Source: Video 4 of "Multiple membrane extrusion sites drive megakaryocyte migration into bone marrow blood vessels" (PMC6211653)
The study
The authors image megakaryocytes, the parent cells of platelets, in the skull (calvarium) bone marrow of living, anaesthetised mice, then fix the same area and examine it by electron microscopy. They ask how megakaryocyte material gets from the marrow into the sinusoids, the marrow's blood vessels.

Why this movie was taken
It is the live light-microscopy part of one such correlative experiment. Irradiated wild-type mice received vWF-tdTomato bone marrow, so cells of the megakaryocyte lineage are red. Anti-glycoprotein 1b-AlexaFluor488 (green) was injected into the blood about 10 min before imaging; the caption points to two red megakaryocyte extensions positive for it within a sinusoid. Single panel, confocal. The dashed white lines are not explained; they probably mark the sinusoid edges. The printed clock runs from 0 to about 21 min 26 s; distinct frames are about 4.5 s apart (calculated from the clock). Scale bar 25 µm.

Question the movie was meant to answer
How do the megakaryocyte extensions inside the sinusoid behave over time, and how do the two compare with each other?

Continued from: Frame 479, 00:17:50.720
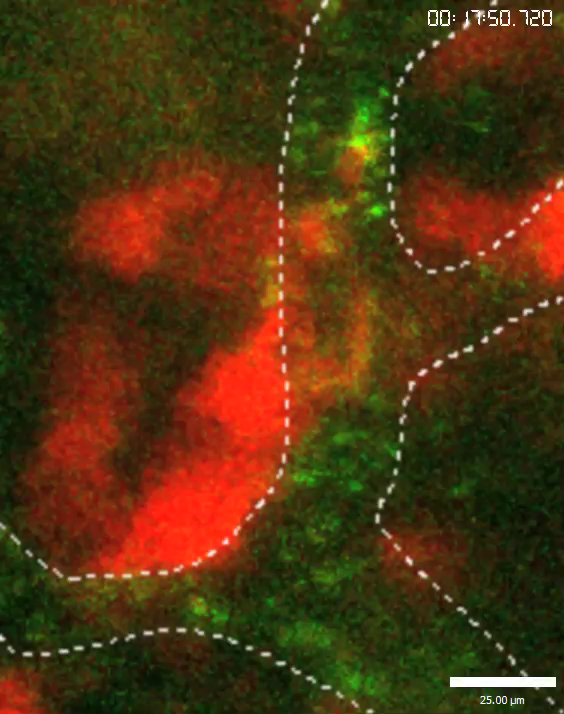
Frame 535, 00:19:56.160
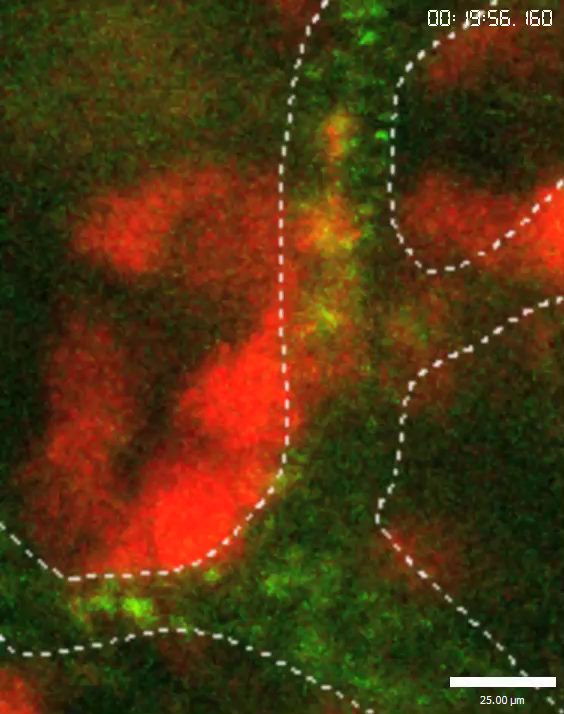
The outer piece stays near the wall lobe for another two minutes and proves to be probably the far end of the long process, so release looks less imminent. Between about 19:18 and 19:38 a thin, doubly labelled strand runs from it through mid-lumen, past the lobe, to the bulge's arm; the lobe lies separately against the wall. The outer piece shifts only about 7 µm, mostly late in the interval, in a lumen where speckled GP1b signal keeps changing. A stem also points from it toward the lobe at 18:10 and nearly bridges the gap by 19:56, but contact between neighbouring extensions would look the same.

The process first arches around a dark gap. The gap then fills, and by the end arm, lobe and outer piece line up along the vessel over about 55–60 µm. Flow has probably collapsed the arch and straightened the process, although overlap or adhering platelets could add to the apparent continuity. Because this span is no longer than before, the change suits unfolding better than growth.

The lobe moves only a few micrometres. The bulge remains attached without advancing, its far flank still low.

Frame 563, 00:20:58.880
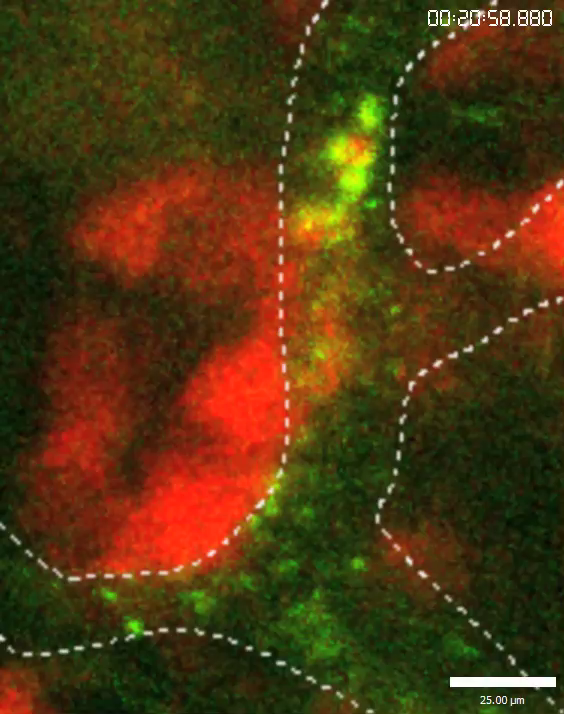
The long process again straightens past the wall lobe, then becomes beaded without releasing its outer piece. At 20:16 dim lumen separates that piece from the rounded lobe, but a thin, beaded strand appears by 20:27. By 20:47 arm, lobe and outer piece form a nearly continuous, doubly labelled path of about 65–70 µm, no longer than before. The lobe hardly moves, and the outer piece has stayed within about 10 µm for over three minutes. Both are therefore held, the piece probably through a process that flexes in and out of the plane.

Within the next 11 s, GP1b concentrates into bright beads around the outer piece while the arm dims. Platelets sticking there, or labelled membrane folding or sliding outward, would explain this better than new membrane. Proplatelet-like beading is possible, but tdTomato does not brighten equally in all the beads.

The bulge does not advance. GP1b beneath it breaks into scattered spots along the low far flank, so the label I called persistent blood-exposed membrane was probably partly transient platelets.

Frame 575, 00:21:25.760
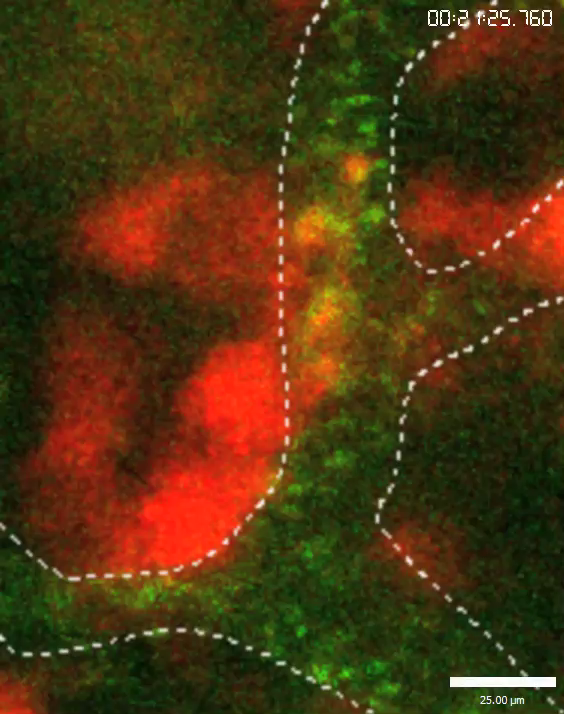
The outer end of the long process sheds most of its GP1b label but not its tdTomato, which supports brief platelet contact over new megakaryocyte membrane as the source of the bright beads. Most beads vanish within about 4.5 s. A GP1b cap then shifts around the piece until about 21:23 and is largely gone by 21:25, though membrane turning out of plane could contribute. The remaining tdTomato-rich piece, about 5–6 µm across, moves only about 5 µm toward the bulge. A short stem runs from it along the luminal side of the wall lobe from 21:03, so it is probably still tethered to the process, although dim lumen follows it at the end.

The lobe stays where it is. With the arm it forms a nearly continuous, doubly labelled band around 21:12–21:16, before a small dark gap reopens, repeating the earlier flexing.

The movie ends without demonstrated release or net growth: the long process folds, beads and swings from its base on the bulge, while the short lobe stays compact and slides within a limited stretch of wall. Their link to different megakaryocytes rests mainly on the electron-microscopy reconstruction of these cells.

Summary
Megakaryocytes lie against marrow sinusoids and push cytoplasm across the endothelium into the blood, where it can become platelets. Here a tdTomato-positive mass bulges from the sinusoid wall with a GP1b-positive arm; its waist, and the electron-microscopy reconstruction of the same cells, show that it is two touching megakaryocytes. In that reconstruction one long process leaves this pair, and a third megakaryocyte sends a short lobe through a narrow neck farther along the wall. These probably correspond to the arm with its mid-lumen strand, and to the compact lobe at the wall.

The long process folds back onto its base by about 01:50, unfolds along the wall to the lobe by 06:35, swings into mid-lumen at 07:30–08:39 and again from 10:36 to 11:30, and is traced along 65–70 µm at 13:01–14:02. From 17:30 its far end shows as a small outer piece, still there at 21:25. The lobe moves back and forth along about 25 µm of wall. The bulge's far luminal flank slowly recedes by about 6–7 µm, mainly after 11:38. Flow acting on soft, held processes probably explains the reversible changes. Neither sustained growth nor release is shown.

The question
The movie answers largely, if these are the two extensions meant. Both persist for 21 minutes without lasting net elongation, but they behave differently. The long process bends, loops, beads and swings across the lumen from a base that stays on the bulge (03:12, 07:50, 11:38, 13:26). The lobe stays compact and held near the wall, sliding reversibly (06:03, 08:44, 10:04, 14:06), then settling at about 17:40. Both are probably anchored, the lobe by its neck; other microscopy shows filaments anchoring protrusions to the endothelium (PMC8063926).

The movie alone does not prove that they are separate, because they often touch and overlap in one plane. Their independent movement at 13:15–14:02 and the reconstruction favour it. In the reconstruction the long process points into a different branch, so it may have been redirected during fixation. Whether the outer piece would detach is not shown.

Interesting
1. GP1b label on the extensions comes and goes within seconds while tdTomato stays (15:27–15:45, 21:03–21:25). Platelets may stick briefly to megakaryocyte processes; membrane rotation is the alternative. Passing platelets carry little tdTomato relative to GP1b, about a quarter as much by display intensity, whereas the strand usually carries at least as much tdTomato as GP1b, so the strand is not platelets alone. Moderately sure. Test: transfer platelets carrying a third label and image fast volumes.

2. A small, faint, doubly labelled body stays at one place near the vessel junction and fades steadily, its GP1b falling by about two thirds from 01:47 to the end. It could be a platelet clump or megakaryocyte fragment caught on the wall, or a macrophage holding labelled material; bleaching or slow focal drift could explain the fading. Low confidence. Test: add endothelial and macrophage labels, then find it by electron microscopy.

3. The bulge's far flank loses about two thirds of its luminal tdTomato by 17:55, while a neighbouring marrow megakaryocyte keeps its brightness, and the marrow-side taper at 15:45 becomes a rounded outline by 21:25. Cytoplasm may be withdrawing or moving into the process; focal drift is possible. The indentation in the outline is present from the start and probably marks the boundary between the two cells. Low confidence on cause. Test: measure each cell's volume in z-stacks, with a nuclear label.

